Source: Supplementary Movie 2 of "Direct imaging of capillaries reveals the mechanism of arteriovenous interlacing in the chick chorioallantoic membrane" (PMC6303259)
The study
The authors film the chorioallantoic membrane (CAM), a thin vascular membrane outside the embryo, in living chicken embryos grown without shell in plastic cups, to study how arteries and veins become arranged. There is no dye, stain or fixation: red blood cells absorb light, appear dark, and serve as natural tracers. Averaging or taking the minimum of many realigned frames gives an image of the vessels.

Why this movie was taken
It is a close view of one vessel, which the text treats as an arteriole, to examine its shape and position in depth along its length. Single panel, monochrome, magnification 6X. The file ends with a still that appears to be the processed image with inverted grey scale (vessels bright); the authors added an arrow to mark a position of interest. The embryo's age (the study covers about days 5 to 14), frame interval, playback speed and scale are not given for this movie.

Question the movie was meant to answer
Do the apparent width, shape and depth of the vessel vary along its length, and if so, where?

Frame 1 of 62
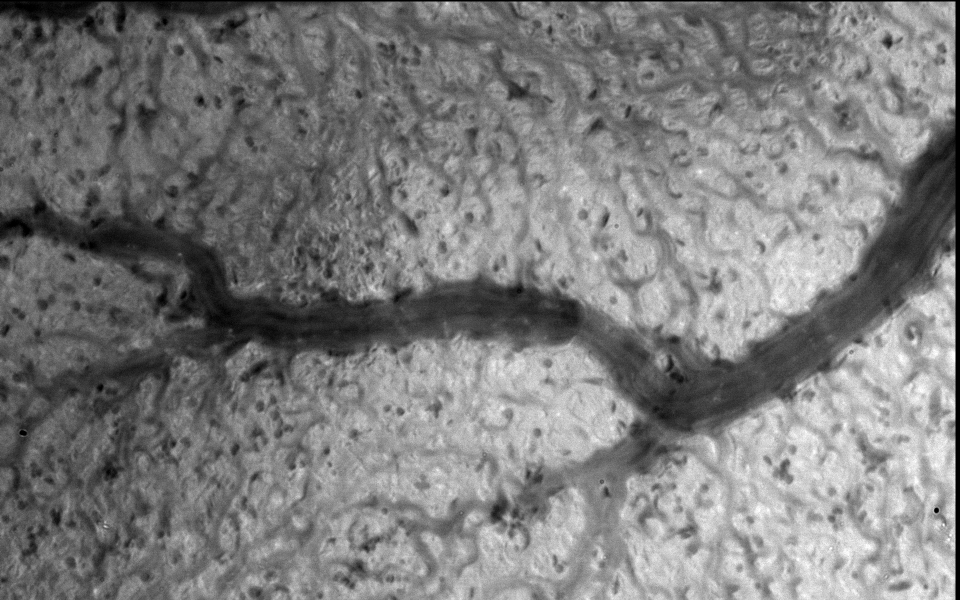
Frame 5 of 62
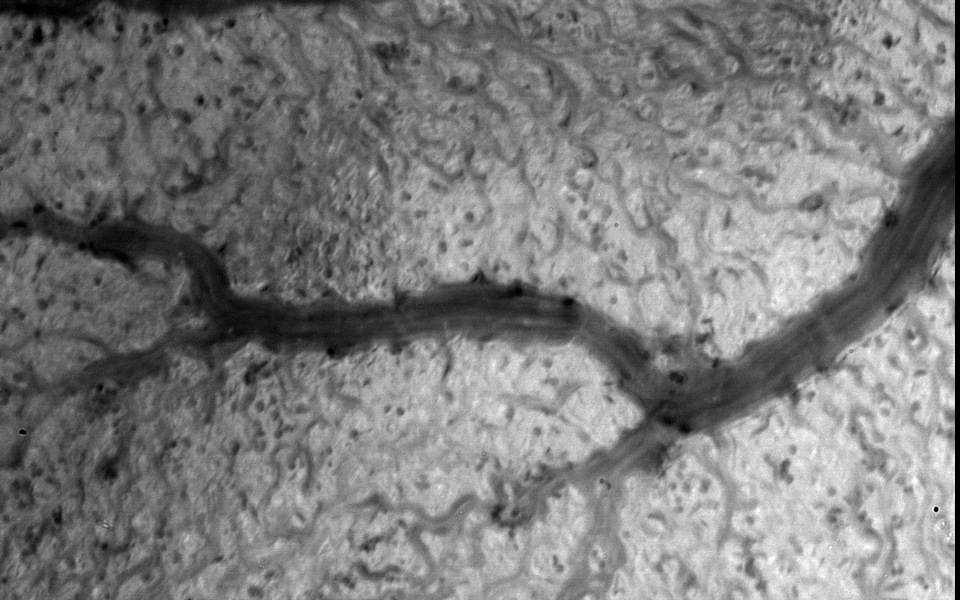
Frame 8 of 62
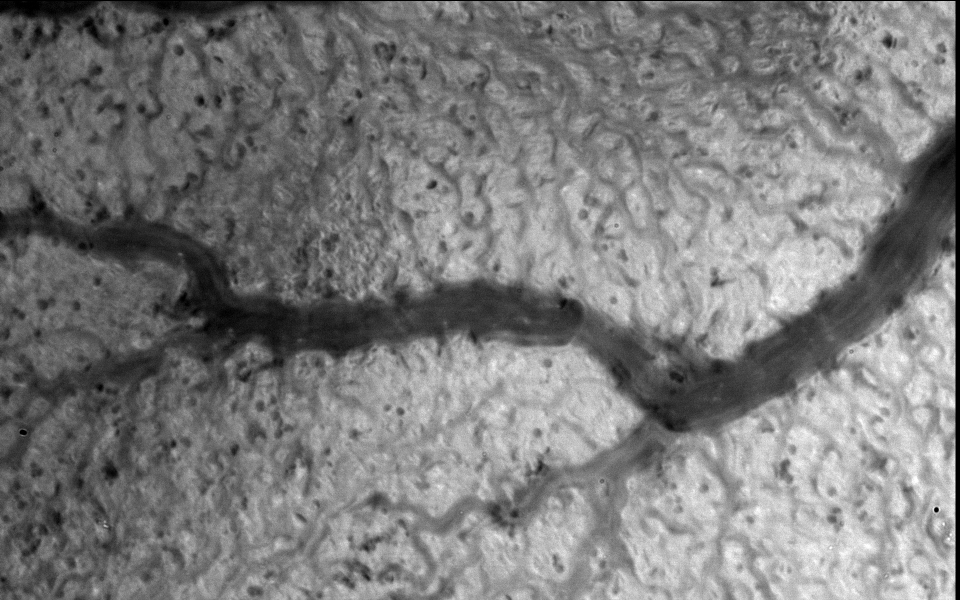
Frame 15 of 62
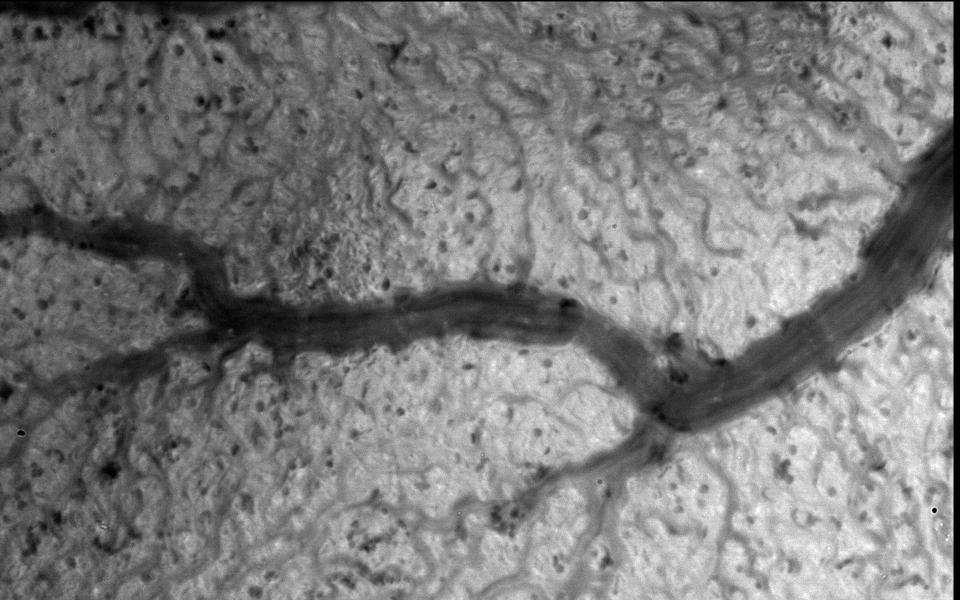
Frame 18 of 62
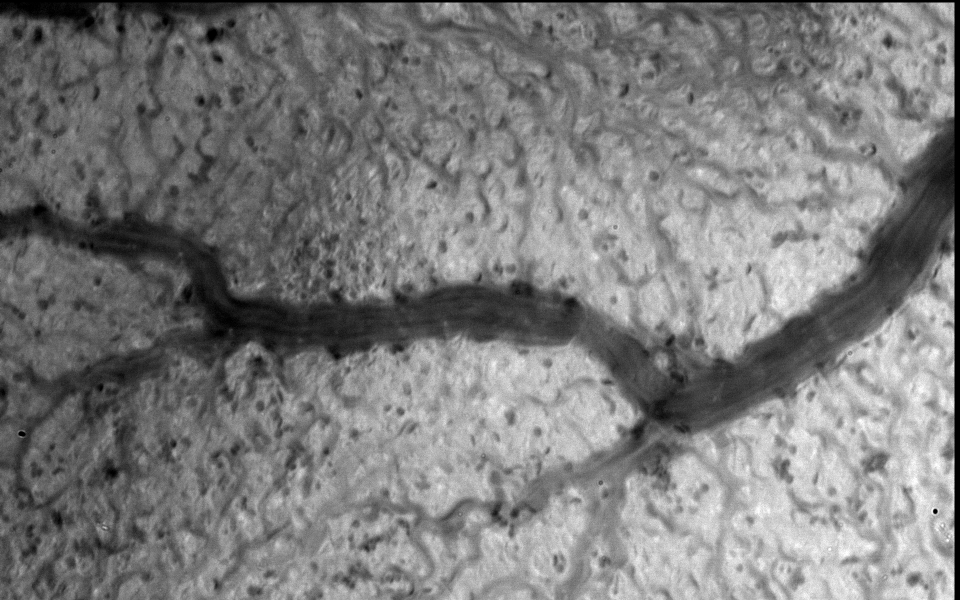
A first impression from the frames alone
Broad segments have scalloped margins and the narrow stretch has smoother ones. Seen: small bumps line the margins of the mid-portion and far trunk at about the spacing of the capillary mesh, and the still keeps this serrated outline. The narrow stretch looks smoother, at least on its outer side. Inference: a flat segment in the capillary plane would keep junctions or close contacts with the mesh, whereas a separated segment would have lost them. Margin roughness could then report attachment to the upper layer without any depth measurement.

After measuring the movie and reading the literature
Attached artery has bumpy edges, already reported
In this one chick artery the broad part has regular side bumps where small vessels meet it and part of the narrow stretch has fewer, but the authors already report sawtooth side branches on flattened segments, and edge smoothness proved too dependent on contrast to show attachment by itself.

The first reader saw bumps along the broad parts of an arteriole, a smoother margin along the narrow stretch, and guessed that bumps mark attachment to the upper capillary layer. This rests on one vessel with one narrow stretch.

What fails comes first. The outer edge of the narrow stretch, the one the reader named, is not clearly smoother than the broad parts, and towards the fork it is the roughest of all because cells and small vessels overlie it. Depth was not measured, and flow direction could not be recovered from the frames. The far trunk is bumpy too, although the paper expects proximal vessels to be round.

What holds: the bumps are fixed structures, agreeing between the two halves of the movie at r=0.97-0.98. They recur every 36-47 px, a little coarser than the 29-31 px mesh, and they sit where blood-carrying channels reach the vessel, on both sides when sampled close to the edge. I read most of them as roots of side branches. The inner edge beside the authors' arrow is smoother, 0.76 against 2.35 px, at all three thresholds, though 1 of 8 independent broad windows is as smooth. The stretch has fewer joining channels, clearly so at one of three sampling distances. It covers little more than one bump period, so a chance gap remains possible. Focus is not a good explanation.

Movie 4 allows a test over time. From frame 1 to 7, three of three arterioles narrow and gain bright cross-spots. Edges become smoother on both sides in two of three when the edge is defined by vessel brightness, but clearly so on both sides in none of three when it is defined by capillary brightness. The smoothing may therefore be a change in relative contrast, not loss of contacts. My earlier single-arteriole result does not stand alone.

The anatomical reading is the authors' own. They report a bilateral sawtooth of regularly spaced in-plane collaterals on flat segments, chimneys with the same spacing on delaminated ones, and conversion of one to the other. Fig 2b is this very field, and Figs 1, 3 and 4 show the chimneys and flat ends. That collaterals rotate, and that delamination smooths the edge here, is untested by me.

The reader's further step, roughness as a stand-alone attachment gauge, is weak. A focus series with labelled endothelium, along both the narrow stretch and the far trunk, would decide it. The observation is partly confirmed, its explanation is already published, and interest is low.

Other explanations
1. Chance gap in branches. For: 54 px against a spacing of 36-47 px; 1 of 8 broad windows as smooth on the lower edge; upper edge unremarkable; channel deficit clear at one of three offsets. Against: it adjoins the authors' marked point. About 0.3.

2. Contrast: edge roughness depends on how dark the vessel is compared with the capillaries. For: in Movie 4 the smoothing depends on the threshold. Against: in the main movie the inner edge is smoother at all three thresholds, and the narrow stretch is paler than the mid-portion (core/background 0.42 against 0.31), which should make capillaries stand out more. About 0.15 for the main movie, about 0.5 for Movie 4's smoothing.

3. Capillaries or cells only crossing above. For: overlying rings and dark cells at the fork corrupt the edge; a projection cannot separate junction from crossing. Against: bumps follow perfused channels close to the edge. About 0.15 for the bulk of the bumps.

4. Defocus of a deeper segment. Against: edge steepness within about 6% of the mid-portion. About 0.05.

5. Larger pores beside the narrow stretch leave fewer capillaries to join. For: visibly larger black pores in the SD image (by eye). The paper itself reports larger pores near arterioles. About 0.2 as a contributor. These overlap and do not sum to one.

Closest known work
PMC6303259 (opened; source paper) is the nearest. Same: this field, sawtooth collaterals on flat segments, chimneys on delaminated ones, same cause. Different: it gives no edge-roughness number. What is left as new is only that number in one vessel, and the finding that it depends on contrast.

PMC8669669 (opened at keyword passages): CAM capillary meshes coalesce into preferential paths with loss of internal tissue pillars, imaged by temporal SD; cites the source paper. In the passages read it does not treat margin roughness or depth.

Other hits of checks were not opened; from titles and openings none is closer.

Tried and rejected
Whole narrow stretch as the test window: fork and overlying cells dominate the upper edge. First Movie 4 measurement on one arteriole (rms 3.97 to 1.66 left, 3.77 to 1.96 right, with a rebound in frame 6) used vessel-relative thresholds only; repeated on three arterioles with blur and a capillary-based threshold, where it did not hold up. Vein in Movie 4 as smooth control: edge finding failed on its dim body, values 5.6 and 6.3 not used; so there is no valid vein control. Flow direction by lagged correlation: no usable signal. Movies 8 and 12: sampled frames show changing or zooming views, unsuited to edge tracking. Movie 3: appears to be the same field as Movie 4 at lower resolution.

